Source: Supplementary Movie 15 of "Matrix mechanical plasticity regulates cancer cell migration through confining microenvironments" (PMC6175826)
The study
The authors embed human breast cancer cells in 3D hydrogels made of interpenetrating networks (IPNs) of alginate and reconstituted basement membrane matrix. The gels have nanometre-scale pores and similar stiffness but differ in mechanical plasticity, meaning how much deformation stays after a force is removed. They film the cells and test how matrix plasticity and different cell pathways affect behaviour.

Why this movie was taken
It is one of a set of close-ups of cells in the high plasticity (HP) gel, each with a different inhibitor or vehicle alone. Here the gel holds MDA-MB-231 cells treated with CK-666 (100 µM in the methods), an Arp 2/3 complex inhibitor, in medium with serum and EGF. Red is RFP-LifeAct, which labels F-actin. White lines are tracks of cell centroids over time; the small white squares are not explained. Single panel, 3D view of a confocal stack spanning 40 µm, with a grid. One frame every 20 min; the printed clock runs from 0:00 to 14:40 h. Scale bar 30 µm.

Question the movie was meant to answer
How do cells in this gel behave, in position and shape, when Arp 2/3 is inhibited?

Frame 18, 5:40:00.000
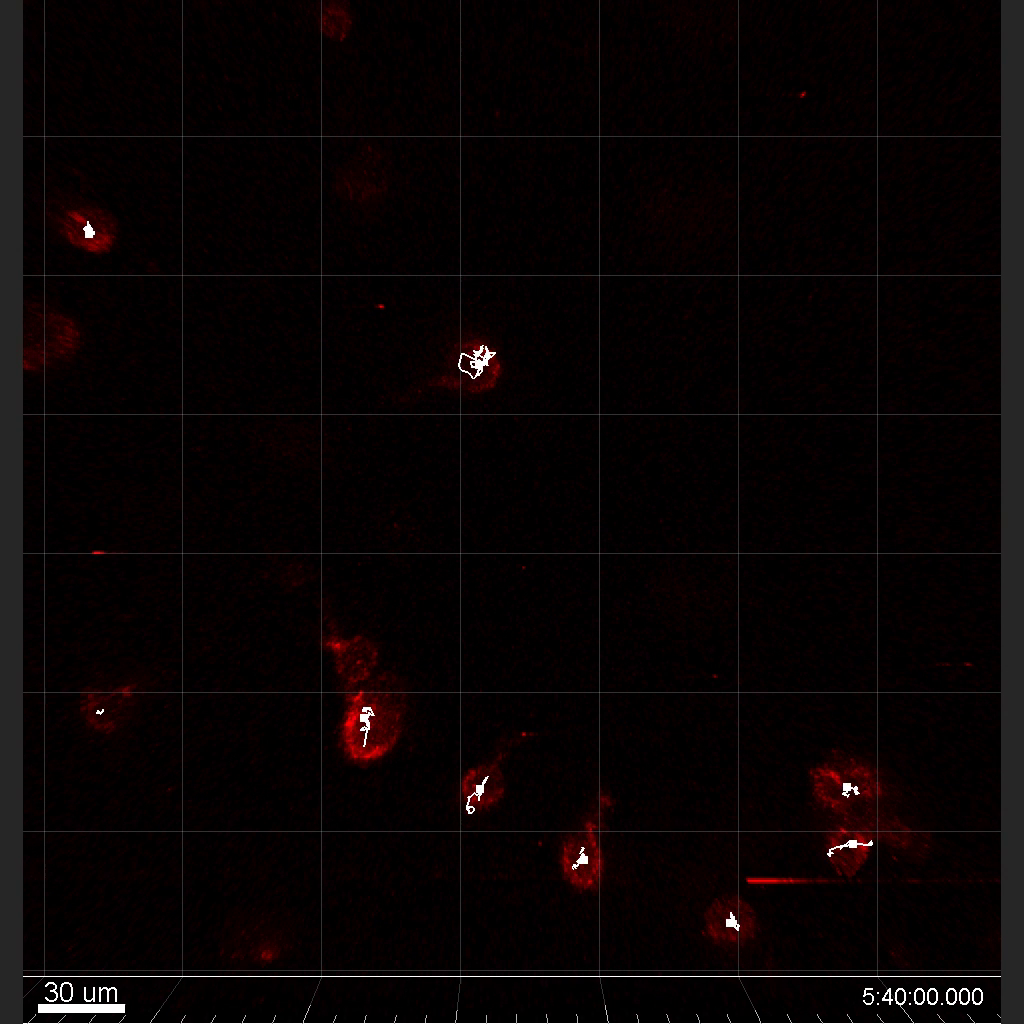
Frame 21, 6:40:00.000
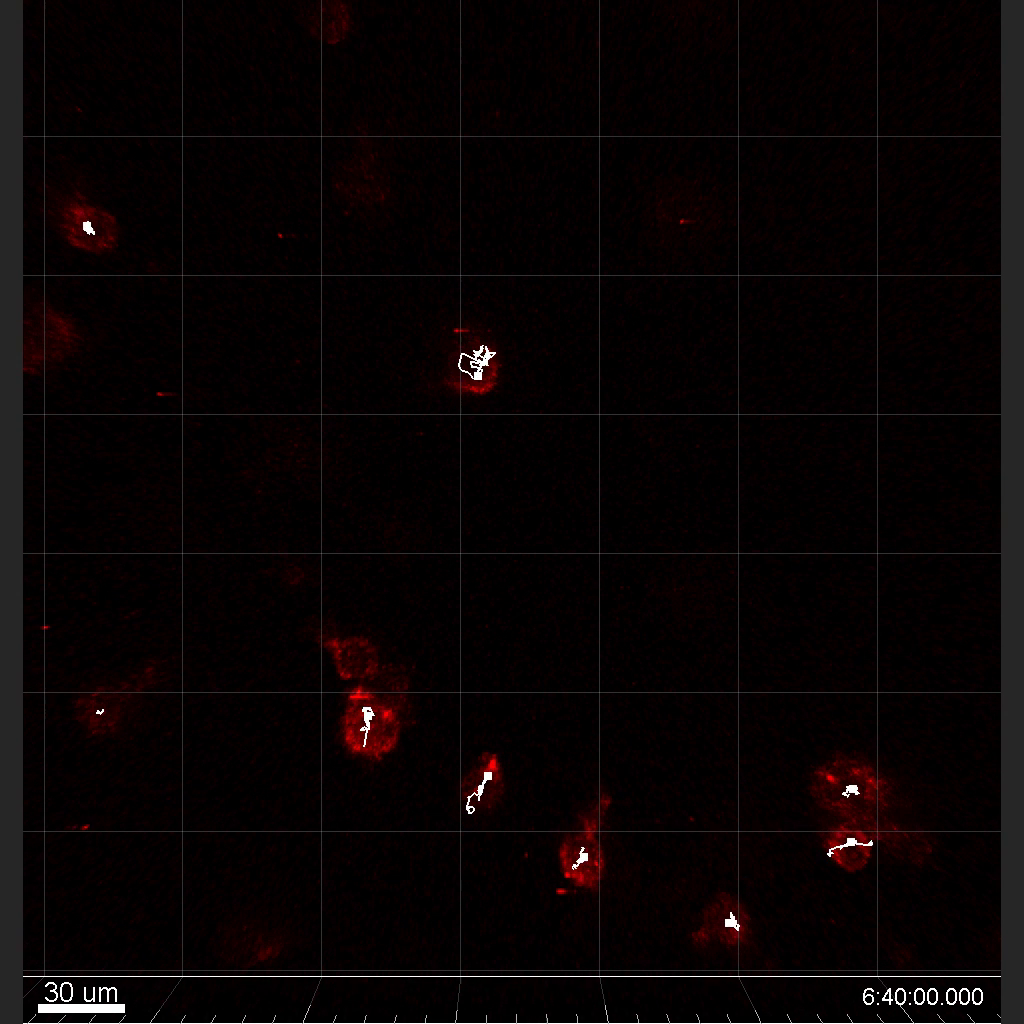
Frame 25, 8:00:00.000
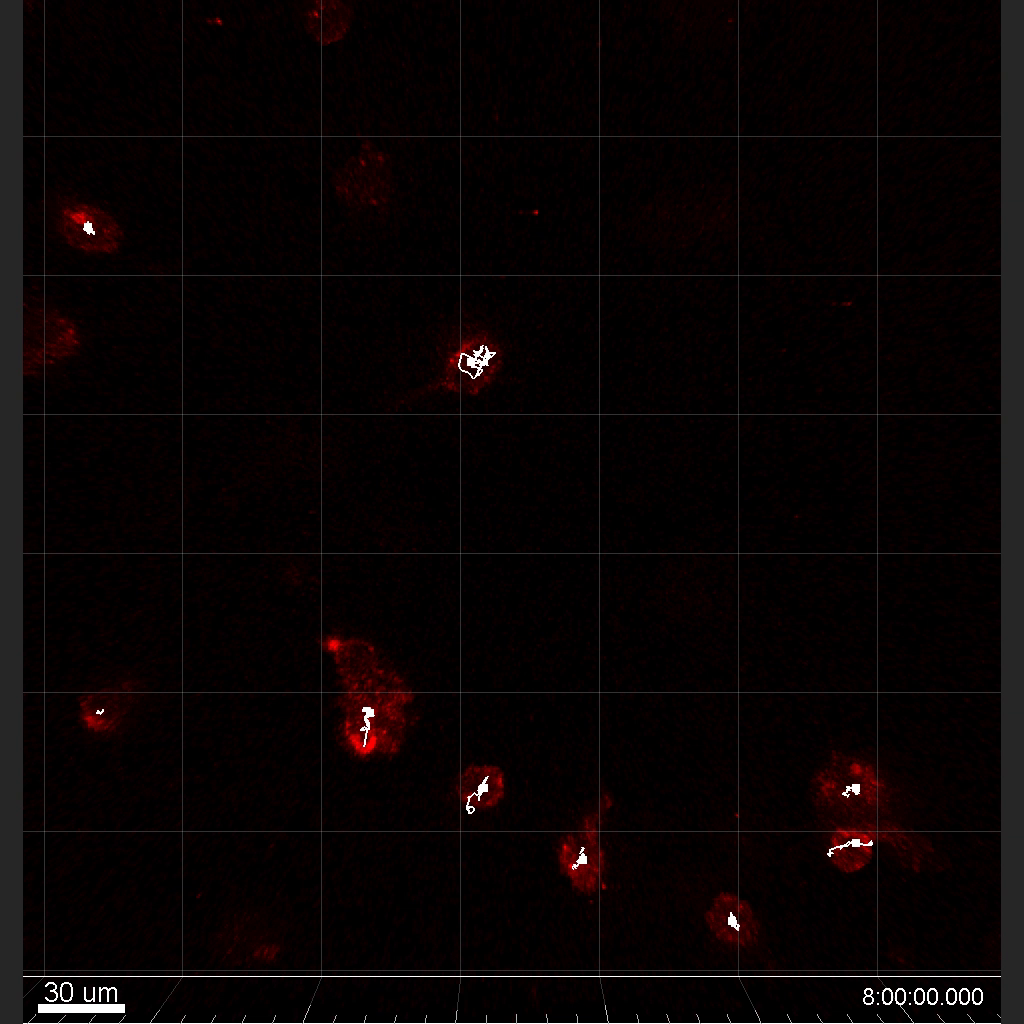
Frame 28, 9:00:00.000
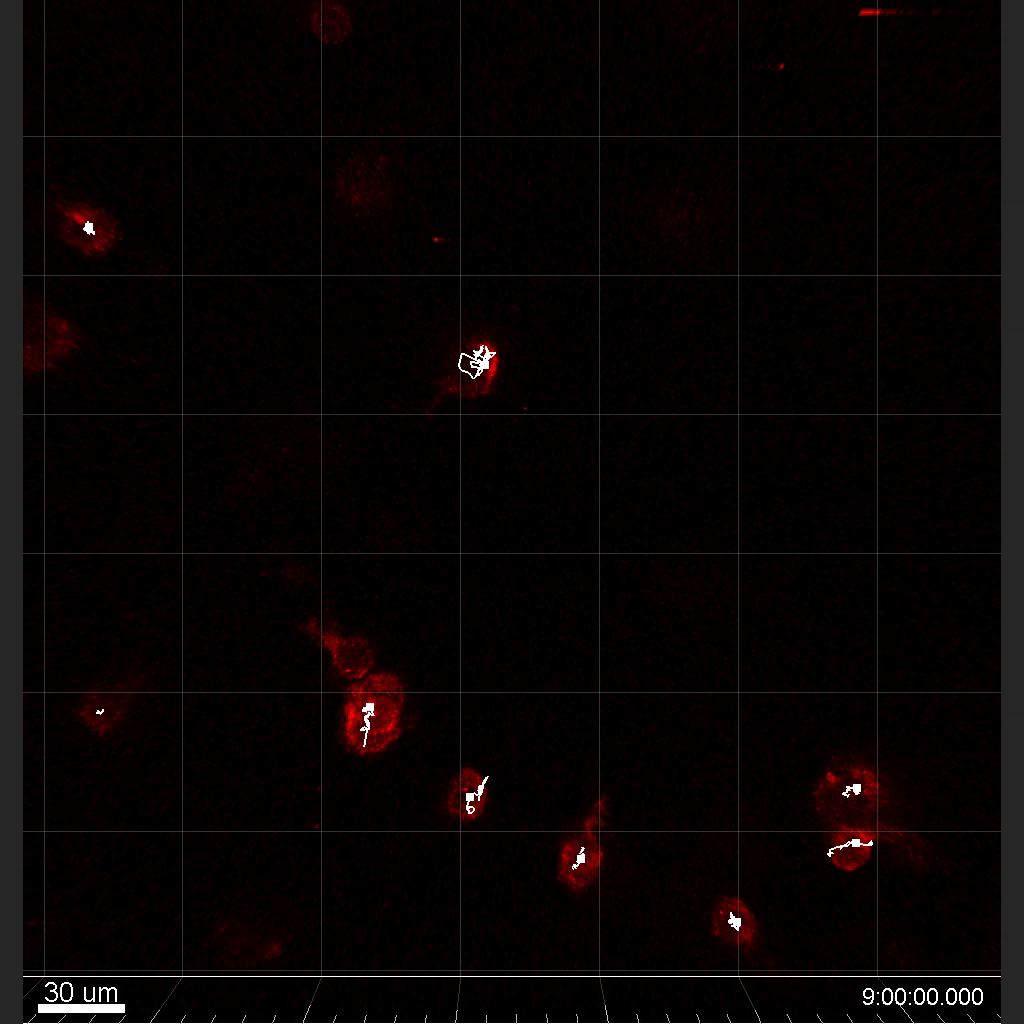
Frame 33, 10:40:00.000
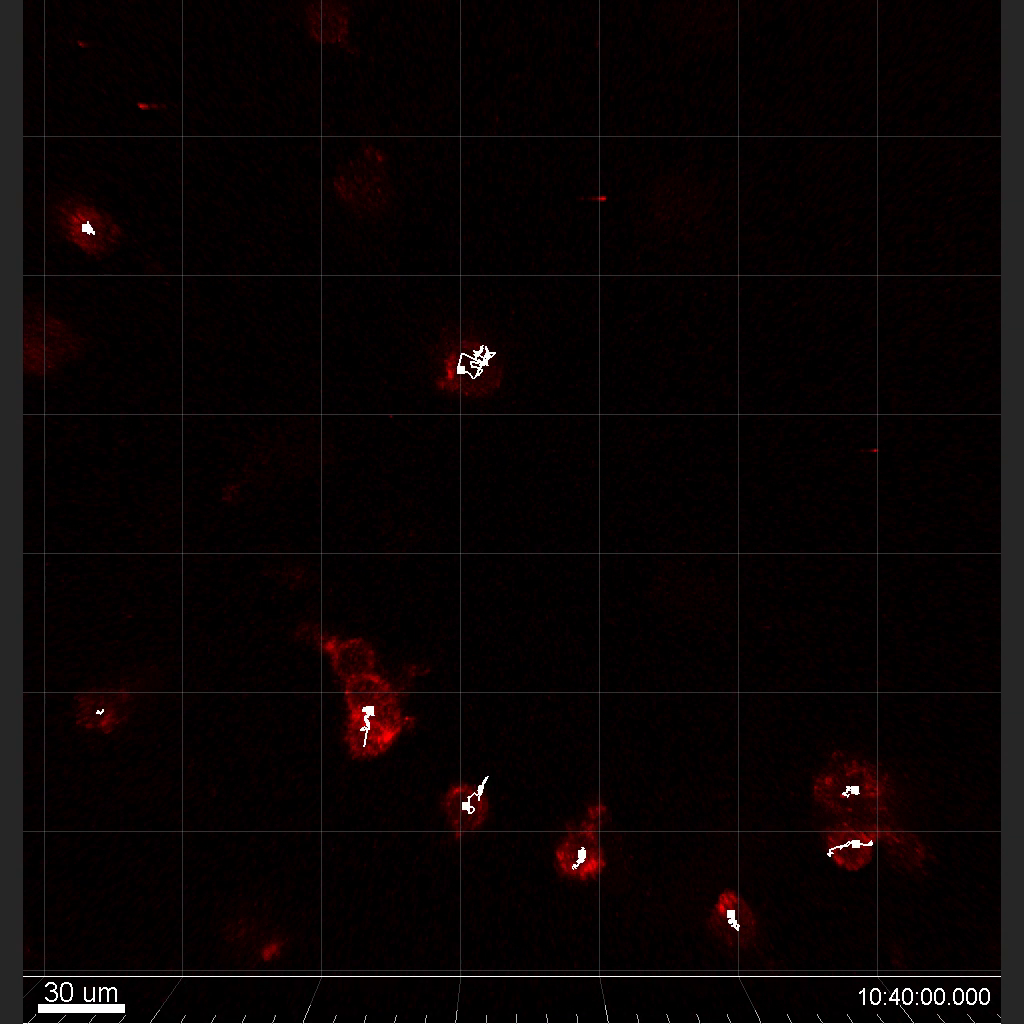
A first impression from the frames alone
A dense cortical F-actin zone circulates around a nearly stationary cell under CK-666. Seen: the dense F-actin crescent passes from the upper edge (about 4:40) to the side opposite the thin process, the lower edge (6:40), then the upper edge again (about 8:40). A second lap goes through the opposite side (9:00), lower edge (10:00), process flank (10:40) and upper edge (11:20). The outline moves only about 2 µm, while the track draws a loop from redistributed signal. After 11:40 the zone stops circulating and stays on one side. Established: circulating cortical actin or actomyosin waves exist in other cells, often with a role for branched actin or formins. Inference: a formin- or contractility-based wave may persist when Arp2/3 is inhibited. The first lap is less continuous, and 20-min sampling could hide disassembly and rebuilding.

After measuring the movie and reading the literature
Actin crescent sweeps around one drugged cancer cell
In one of seven breast cancer cells measured under an Arp2/3-blocking drug, an actin-rich patch at the edge of a cell that stayed put appeared to shift clockwise twice, by almost half a turn and then about three quarters of a turn, before settling on one side; pictures every 20 minutes cannot show whether it moved or was rebuilt.

The boldest claim kept is small: in 1 of 7 CK-666 cells that could be scored, and in 0 of 42 cells in three other close-ups, a bright F-actin crescent made two same-sense sweeps around a stationary rounded cell.

The tests that would show true circulation cannot be run here: faster sampling, z-resolved data, a nuclear or membrane marker, and a second CK-666 movie. The test of repetition came out against a general effect.

I masked the white overlay and measured cortical brightness by angle. The cell withdraws its upper part and rounds, shifting about 6 um, then holds its centroid within about 1 um. From f15 to f21 the crescent goes clockwise from top through right to lower edge, about 144 degrees. From f21 to f27 no direction can be measured. From f27 to f35 it passes top, right, bottom, left and upper left, about 280 degrees in 2 h 40 min. It then jumps about 154 degrees in one frame and parks on the right. The authors' centroid marker follows the same path, so the track loop here mostly records actin redistribution rather than migration. The first reader's two laps are not supported: the winding count runs from 0.3 to 2.35 turns with small centre shifts.

The statistics are mixed. In the preselected window 17 of 20 steps are clockwise (permutation p=0.003 two-sided), and the cell ranks first of 49 at the nominal centre. Against this, a blind window gives p=0.11, two other cells have lower blind p with tiny asymmetries, a random-walk null gives 0.04-0.09, a 4 px centre shift can remove the lead, and three cells have longer one-way sweeps.

I favour a moving cortical assembly or contractile site (about 45%, inferred). Undersampled switching is close behind (about 35%): a vehicle cell filmed every 5 min switches its bright pole end to end within tens of minutes. Rotation is less likely because the lower-left process mostly keeps its angle, but its signal fades at f34-36. Mechanism is untested, and LifeAct alone does not show that Arp2/3 was fully blocked.

The source paper reports CK-666 for migration, shape and bead displacement, not cortical circulation, in the text and Figs 2-4 that I opened; supplementary figures were read only as legends. Nearest is PMC11378572, where actin waves persist and slow under CK-666 in mast cells with 20-30 s cycles. What is left as new is the hour scale and the confined carcinoma cell, in one cell.

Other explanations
1) Undersampled switching or independent patches, without true circulation: about 35%. For: in vehicle Movie 11 one cell's bright actin pole alternates top and bottom within tens of minutes; the paper plots protrusion cycles of roughly 100 min (Fig 3e); vehicle cells show abrupt flips at 20 min; null p=0.04-0.11. Against: positions come in order through about 270 deg in sweep 2. Thinning Movie 11 to 20 min gave at most |0.07| in larger regions, but 0.17 in one small region, and only 11-12 frames each, so this is a weak test.
2) Rotation of the whole cell or of its body in the gel pocket: about 12%. For: no nucleus visible; the lower-left process signal fades at f34-36 (2.0, 1.5, -0.5) as well as at f23, f30 and f39. Against: it is otherwise present at the same angle in both sweeps.
3) Actin cap tilting through z, seen in projection: about 6%; not testable.
4) Overlay, drift, focus or display artefact: about 2%. Overlay masked, drift small, marker agrees.
5) The first reader's formin or contractility wave that persists without Arp2/3: one possible mechanism within the best explanation; untested.

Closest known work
Nearest opened: PMC11378572 (passages). Same: actin and formin waves in the cortex persist under CK-666, with longer cycles. Differs: mast cells, basal cortex, cycles of 20-30 s, formin and Cdc42 reporters, many cells.
PMC8982894 (passages). Same: waves travel around rounded cells. Differs: mouse embryo, contraction waves of 80-150 s, no Arp2/3 block.
PMC6175826 (source, opened). Same cells and gel; reports protrusion oscillations, not circulation.
PMC5762918 and PMC12148041: abstracts only; fast cortical waves in immune cells, actomyosin waves in fly fat body cells.
Left as new: only the hour-scale, same-sense sweeps in one CK-666-treated carcinoma cell in a confining 3D gel. Nine searches found no such report; that is weak evidence of absence.

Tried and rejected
Whole-movie winding as the main measure: 0.3-2.35 turns with a 5 px shift, and large values in dim cells. Longest one-way sweep: not discriminating; weakly asymmetric cells reach 341 deg. I therefore used frame-to-frame angular cross-correlation, which was chosen after seeing the cell. Candidate repeats viewed and rejected: vehicle y70 x102 (dim, moving, out of focus), ROCK-inhibitor y346 x363 (slow drift in a nearly uniform ring), blebbistatin y531 x486 (dim, noisy). The ROCK-inhibitor cell y700 x183, with the 341 deg sweep, was seen only as a kymograph, not as a montage. Movie 11 switching cell: autocorrelation has no clear peak, so no period claimed. Movie 3 too coarse. First crops were too low and redone. Correction to my first draft: the centroid SD is 0.9 um, not px.

